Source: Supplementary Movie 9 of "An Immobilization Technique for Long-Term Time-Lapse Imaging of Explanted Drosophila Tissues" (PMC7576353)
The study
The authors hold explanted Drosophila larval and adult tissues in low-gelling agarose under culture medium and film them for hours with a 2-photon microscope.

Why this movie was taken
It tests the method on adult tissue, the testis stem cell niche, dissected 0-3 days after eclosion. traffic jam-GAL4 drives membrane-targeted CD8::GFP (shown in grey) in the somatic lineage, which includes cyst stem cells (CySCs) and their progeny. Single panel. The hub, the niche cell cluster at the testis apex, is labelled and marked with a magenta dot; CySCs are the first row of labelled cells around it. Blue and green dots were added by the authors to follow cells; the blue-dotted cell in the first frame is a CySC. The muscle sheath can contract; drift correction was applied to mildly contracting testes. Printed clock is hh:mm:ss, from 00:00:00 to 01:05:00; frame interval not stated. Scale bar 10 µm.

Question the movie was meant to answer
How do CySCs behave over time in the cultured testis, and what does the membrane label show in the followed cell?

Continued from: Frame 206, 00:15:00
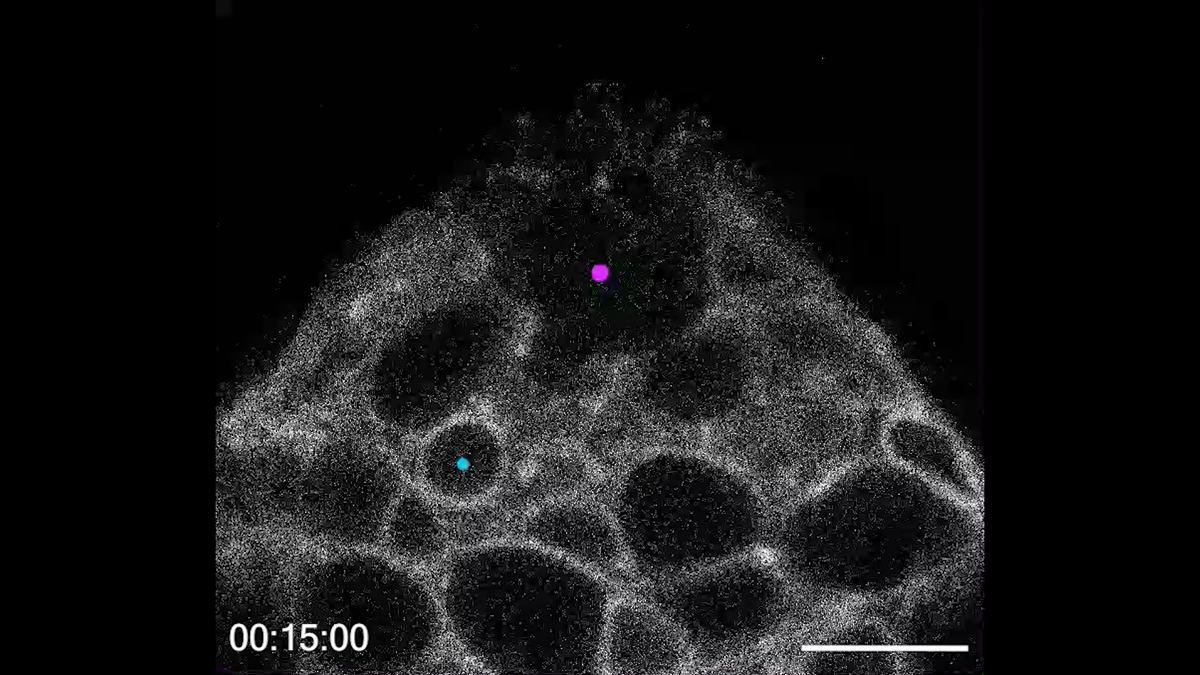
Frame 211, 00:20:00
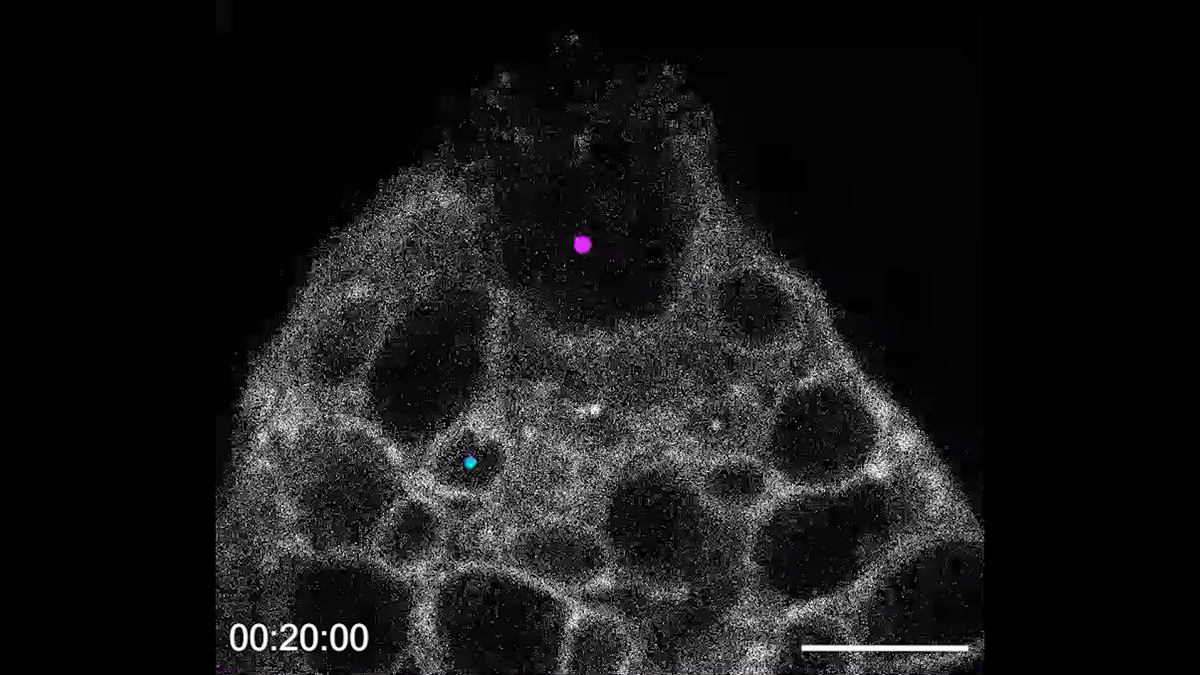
The testis apex deforms much more in this interval, probably because the muscle sheath contracts or the tissue shifts in depth. The tip becomes narrower and more pointed, and the flank opposite the followed CySC moves inward. There, several dark profiles become distinct within CD8::GFP-labelled membrane, while the probable GSC profile on that side of the hub gives way to diffuse label. So many simultaneous changes fit a new section better than division or differentiation.

The followed CySC remains about 14–15 µm from the marked hub centre, so the deformation has not displaced it from the niche. Its interior is now smaller and more angular, about 3–4 µm across, with a second membrane line beneath it, but it is as dark as before. An off-centre cut or squeezing could explain this. So could early mitosis: in another CySC filmed in the same study, the nuclear outline became irregular within about ten minutes before it took a mitotic diamond shape, so the angular border does not argue against mitotic entry. There is still no furrow or second interior. The bright puncta in nearby somatic territory may be endomembranes or membrane junctions.

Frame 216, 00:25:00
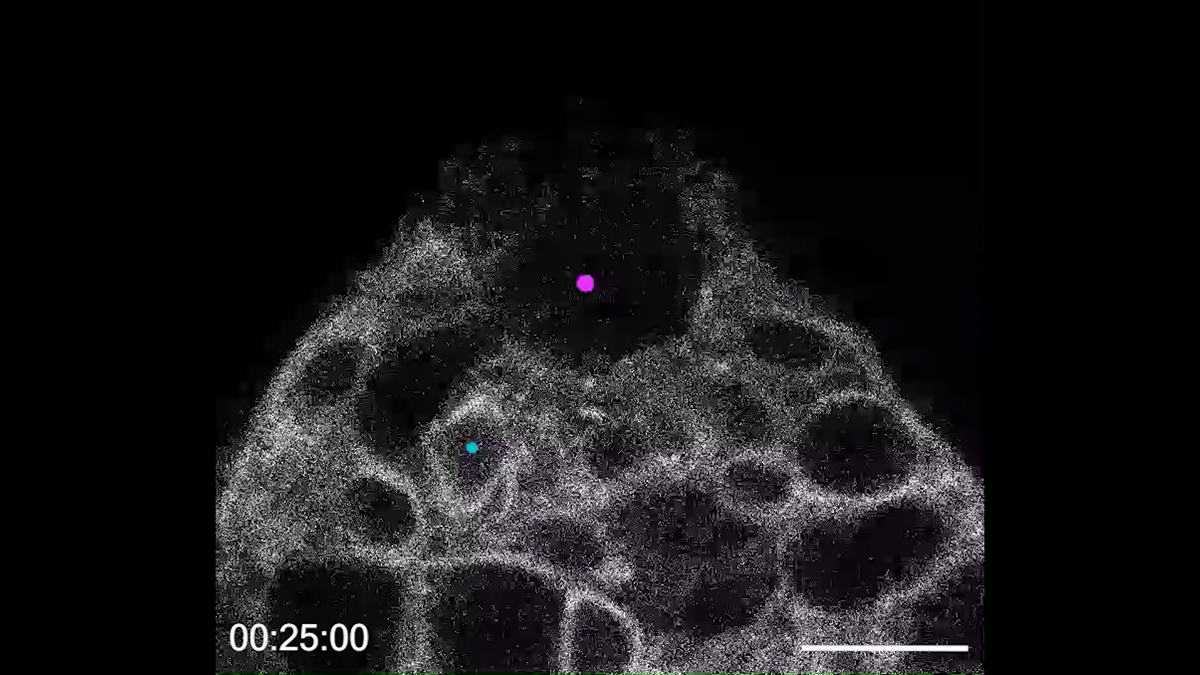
The followed CySC is probably entering mitosis with its nuclear envelope still in place. Over five minutes the small, angular profile has lengthened along the hub-to-body direction, to about 6 by 4.5 µm between its labelled borders. Slightly more CD8::GFP reaches into the interior, about 40% of the border's brightness instead of 30%, but a dark core remains. A thick crescent marks the hub-facing side, and at the opposite end an inner border and a second line run side by side. In other Drosophila stem cells, neuroblasts, CD8::GFP shows that the nuclear envelope persists through a semi-closed mitosis (PMC8491657). Here the inner border is therefore probably nuclear envelope with associated ER, and the outer line may be the cell surface or a neighbour. An oblique cut could mimic this, and the label shows neither spindle nor chromosomes. No furrow or second interior is visible.

The CySC now lies about 12 µm from the marked hub centre, down from nearly 15. The apex has become blunter and the hub has shifted toward deeper germline profiles that barely moved, so tissue compression or relaxation, rather than active migration, probably explains most of this approach.

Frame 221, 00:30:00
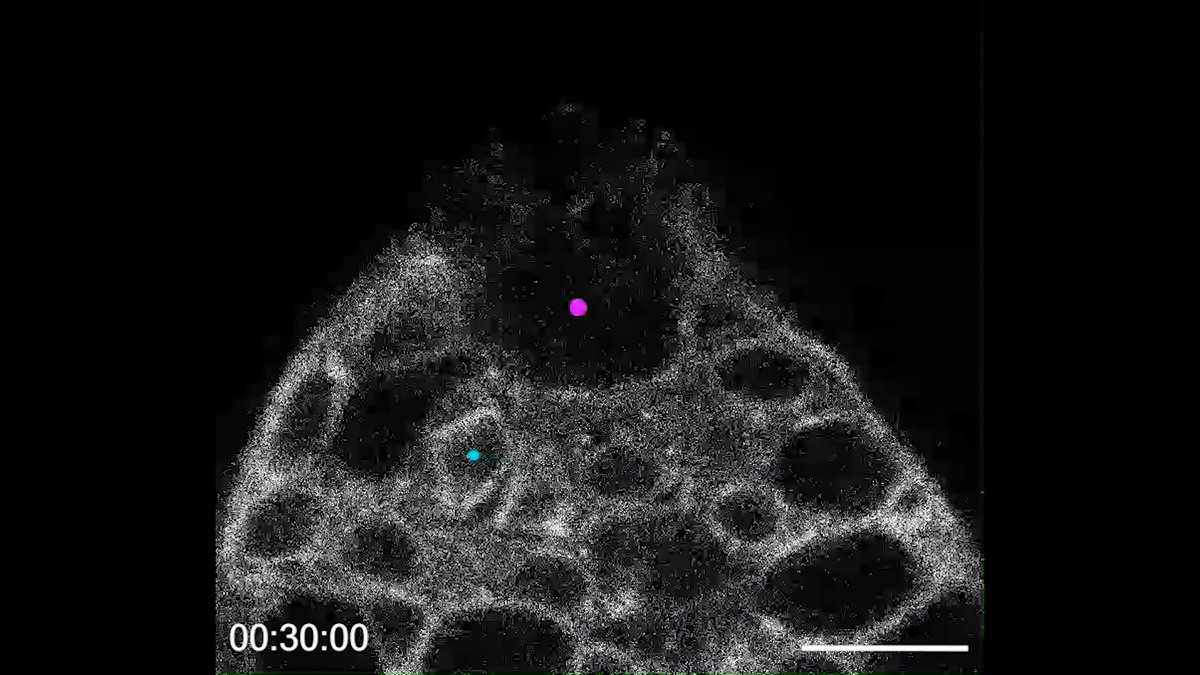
The followed CySC now looks more like a cell in mitosis whose nuclear envelope has not dispersed. An angular CD8::GFP border, about 5.7 µm long toward the hub and 4 µm wide, still encloses a darker core. The interior has not filled: it stays at about 40% of the border's brightness, as five minutes ago. The densest label forms two facing, oblique bands, one toward the hub and one at the opposite end, joined by weaker sides. This resembles another CySC filmed in the same study, whose envelope persisted in mitosis and became diamond-shaped inside a rounded cell. Spindle poles pressing on a retained envelope could give such corners, and ER also gathers at the poles in fly embryos (PMC4331435). The separate line beyond the far band may be the cell's own surface or a neighbour. A grazing cut through a folded interphase nucleus remains possible, and no furrow or two interiors are visible, so division is not yet shown.

The hub has shifted another 1.5 µm or so inward, bringing the CySC to about 11 µm from the marked hub centre, while the opposite flank narrows. Sheath contraction probably explains this shortening better than active migration. On that flank the large germline profiles persist, still wrapped in somatic membrane.

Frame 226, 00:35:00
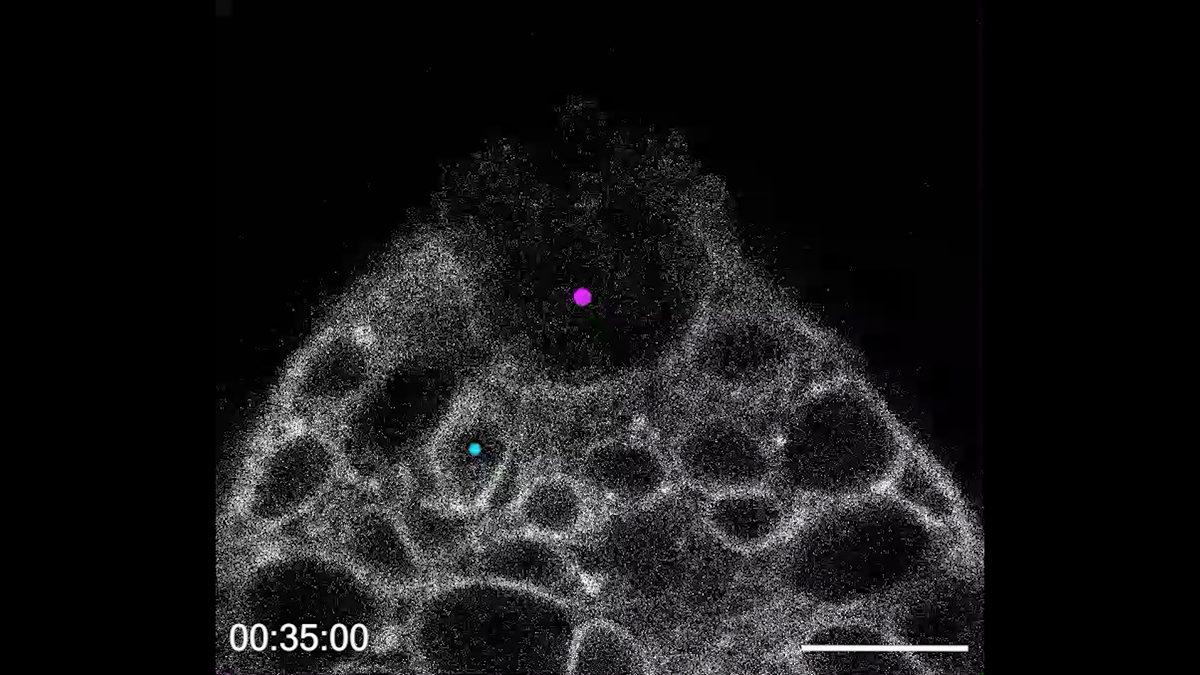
The followed CySC is still a single cell, and it still looks mitotic: a CD8::GFP border continues to enclose a dark core, now drawn out to a point toward the hub. The two facing bands have changed shape. The hub-facing cap has become a fainter, tapering tip, while the opposite end keeps a thick, curved band, with a second line about 2 µm outside it on one flank. The interior remains at about 40% of the border's brightness, so the probable nuclear envelope has not dispersed. A retained envelope stretched around a spindle that points toward the hub could produce this shape. In earlier work on CySCs, the spindle repositions in anaphase so that one pole approaches the hub. An oblique cut through an interphase nucleus cannot be excluded, and no furrow or second interior is visible.

A small, brightly ringed round profile now lies about 6 µm away. It is probably a neighbour entering the section rather than a daughter, because no furrow preceded it and other dark profiles become distinct across the niche at the same time. The CySC remains about 11 µm from the hub marker, so the hub's earlier approach has paused, perhaps as the sheath relaxes.

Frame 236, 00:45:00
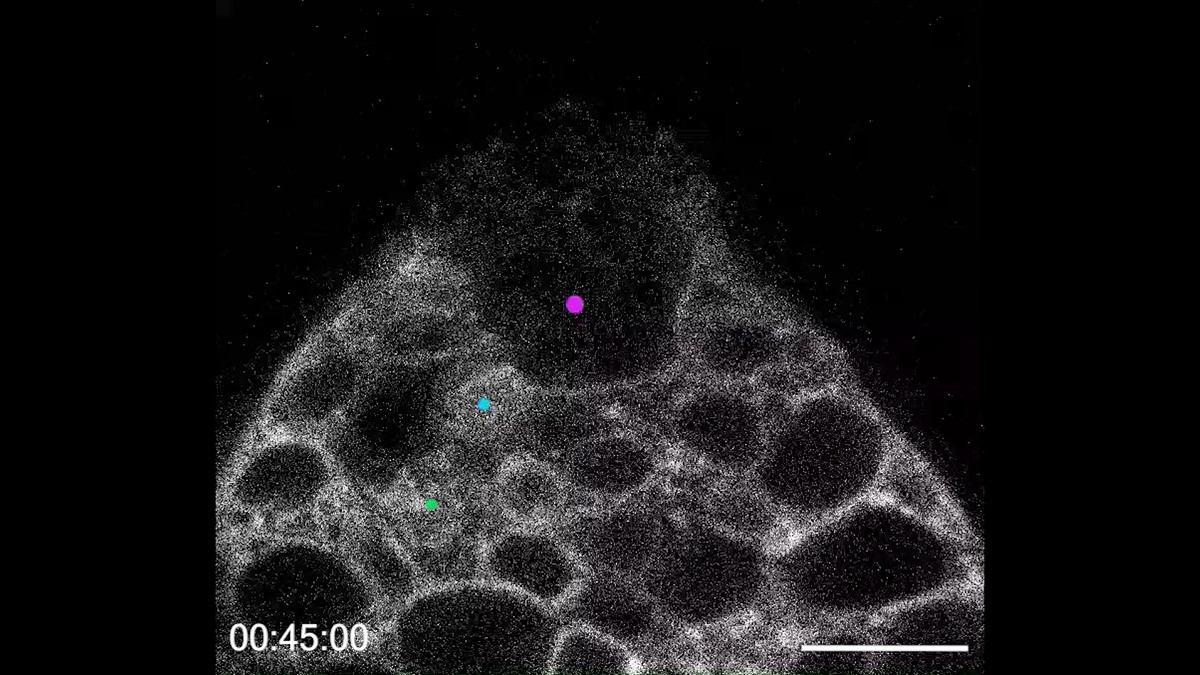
The followed CySC has probably divided along the hub-to-body axis, and the membrane border that enclosed its dark core at 35 minutes has disappeared or been remodelled. At 40 minutes the cell is one long body, with a continuous border along the adjacent germline profile and the authors' two daughter markers about 5.7 µm apart. CD8::GFP now fills it: the interior rises from about 40% to about 70% of the border's brightness, and to 90–100% in both daughters at 45 minutes. This fits anaphase to telophase, with the former envelope and ER drawn in around the separating chromosomes, although chromosomes are not labelled. By 45 minutes the markers are about 6.7 µm apart, and a compact, bright, rounded daughter lies against the hub border. The other, less sharply bounded, lies in the somatic territory behind, with dimmer label between them. This suggests furrowing, but no complete partition is resolved.

The tapering toward the hub at 35 minutes was therefore probably spindle elongation. In other work, CySC spindles reposition in anaphase so one daughter inherits the hub-proximal place. This geometry matches, but position alone does not show which daughter stays a stem cell. The nearby ringed profile persists separately, so it was a neighbour.

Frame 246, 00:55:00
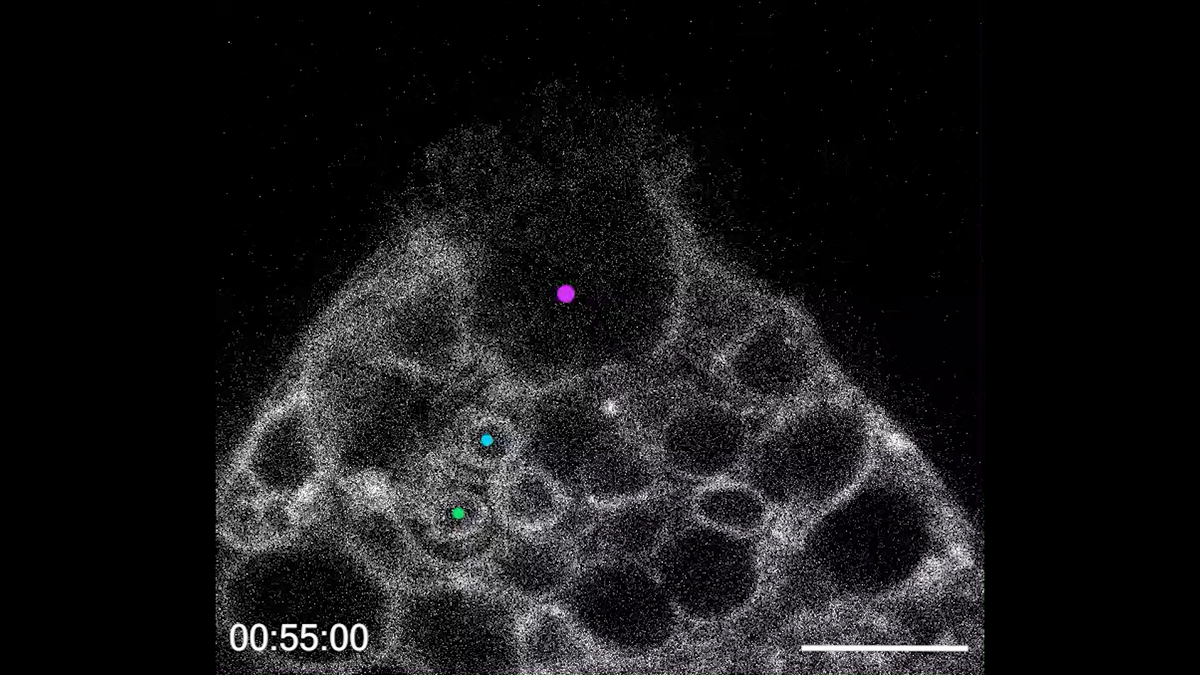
The CySC's two daughters are probably rebuilding their nuclei and leaving mitosis. The filled, ill-defined bodies have given way to two CD8::GFP rings, each about 2.5–3 µm across with a darker interior. The ring farther from the hub is discernible at 50 minutes, and both are clear by 55. Because CD8::GFP also enters internal membranes, these are probably ER and reforming nuclear envelope, smaller than the pre-division interior as expected for new telophase nuclei. This makes division much more secure, although abscission cannot be seen.

The daughters' markers have closed from 6.8 to about 6.2 and then 4.7 µm. Most of this comes from the hub-side daughter, which retreats from 8 to 10 µm from the hub marker, while its sister stays near 15. Spindle disassembly and nuclear recentring could explain this, with some contribution from plane shift. My “separating” therefore held only until 45 minutes, and the hub-side nucleus's proximity was transient. A hub-contacting extension could still remain, so daughter fate is open.

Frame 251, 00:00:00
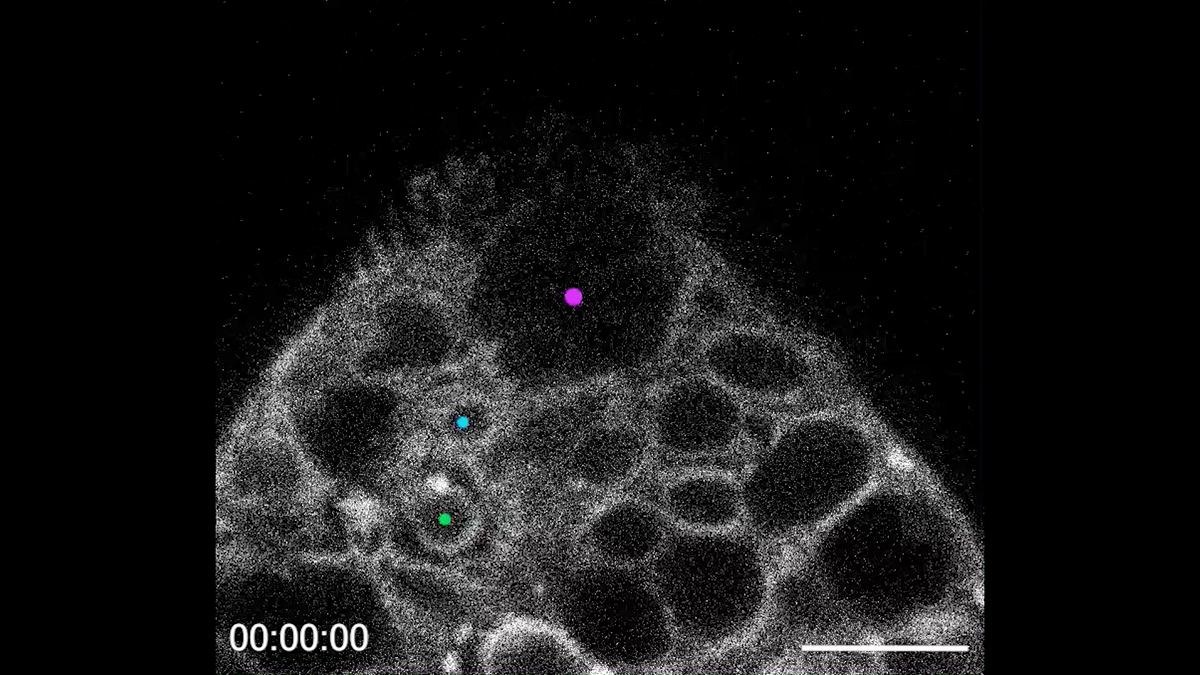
The two CySC daughters persist as separate cells, each with its own dark interior, and probably continue rebuilding interphase nuclei. The clock reads 00:00:00, but two followed daughters rule out a return to the undivided starting state; it is probably 01:00:00 with the hour not displayed.

The daughter farther from the hub now has a clearer, broader CD8::GFP ring, roughly 4 µm across, inside a darker rim. This fits an expanding nuclear envelope with ER around it, though a more central cut would also enlarge it. The hub-side interior remains smaller and its border more diffuse. A bright spot between the daughters, closer to the far one, could be a midbody or clustered endomembranes.

Their markers are again about 6 µm apart, so the closing I described did not continue. The hub-side daughter stays about 10 µm from the hub marker and its sister about 15.5 µm. The apex has blunted and the nearby ringed neighbour has left the section, so tissue deformation and plane change probably contribute. Neither abscission nor fate is settled.

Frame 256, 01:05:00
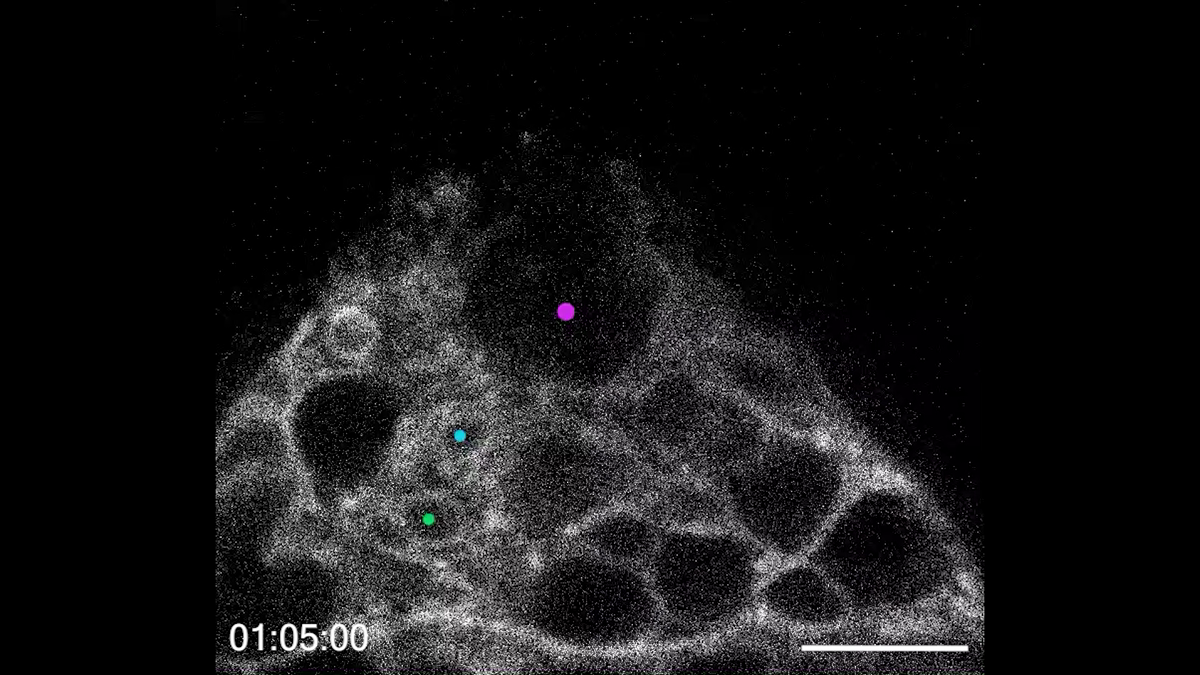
The two CySC daughters stay together behind the hub about 20 minutes after their probable division. The clock now reads 01:05:00, which supports my reading of the previous 00:00:00 as 01:00:00. Their markers lie about 5.4 µm apart, at roughly 10 and 15 µm from the hub marker, so neither daughter is clearly leaving the niche.

The far daughter's broad CD8::GFP ring has given way to a dark interior only about 2.5 µm across with a diffuse border. Nuclei rebuilding after mitosis should not shrink this way, so the apparent expansion I described probably owed much to a more central cut. The bright spot between the daughters has also disappeared, which leaves the midbody idea unsupported, though it may have left the plane.

The section has clearly shifted again: a hub-side dark profile is replaced by label, and a ring about 3 µm wide, probably another somatic cell's nucleus, appears beneath the sheath. The explanted niche thus probably still supports CySC division, but abscission, hub contact and daughter fate remain open.

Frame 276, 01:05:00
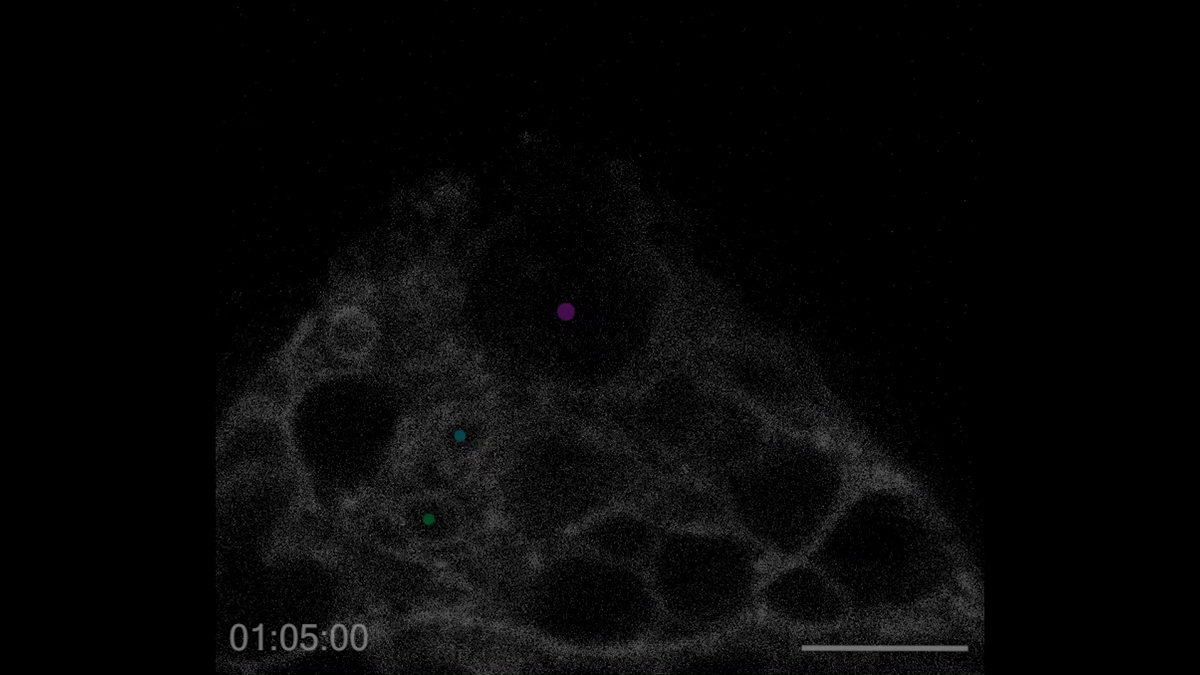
The niche shows no further biological change: the clock stays at 01:05:00, and both CySC daughters and the germline profiles wrapped by somatic membrane keep their places as this last moment is held. The CD8::GFP signal dims together with the authors' markers and the clock, so this is the movie fading out, not bleaching or loss of traffic jam-GAL4 activity.

My last note, that the explanted niche probably supports CySC division, needs narrowing. Possible mitotic changes appeared by about 25 minutes and the daughters by about 40–45, so the cell had probably replicated its DNA before filming began. The movie therefore supports completion of a mitosis in culture, but does not show that the niche can drive a whole new cell cycle. The daughters end about 5.4 µm apart and still behind the hub, so abscission and which of them, if either, remains a stem cell stay unresolved.

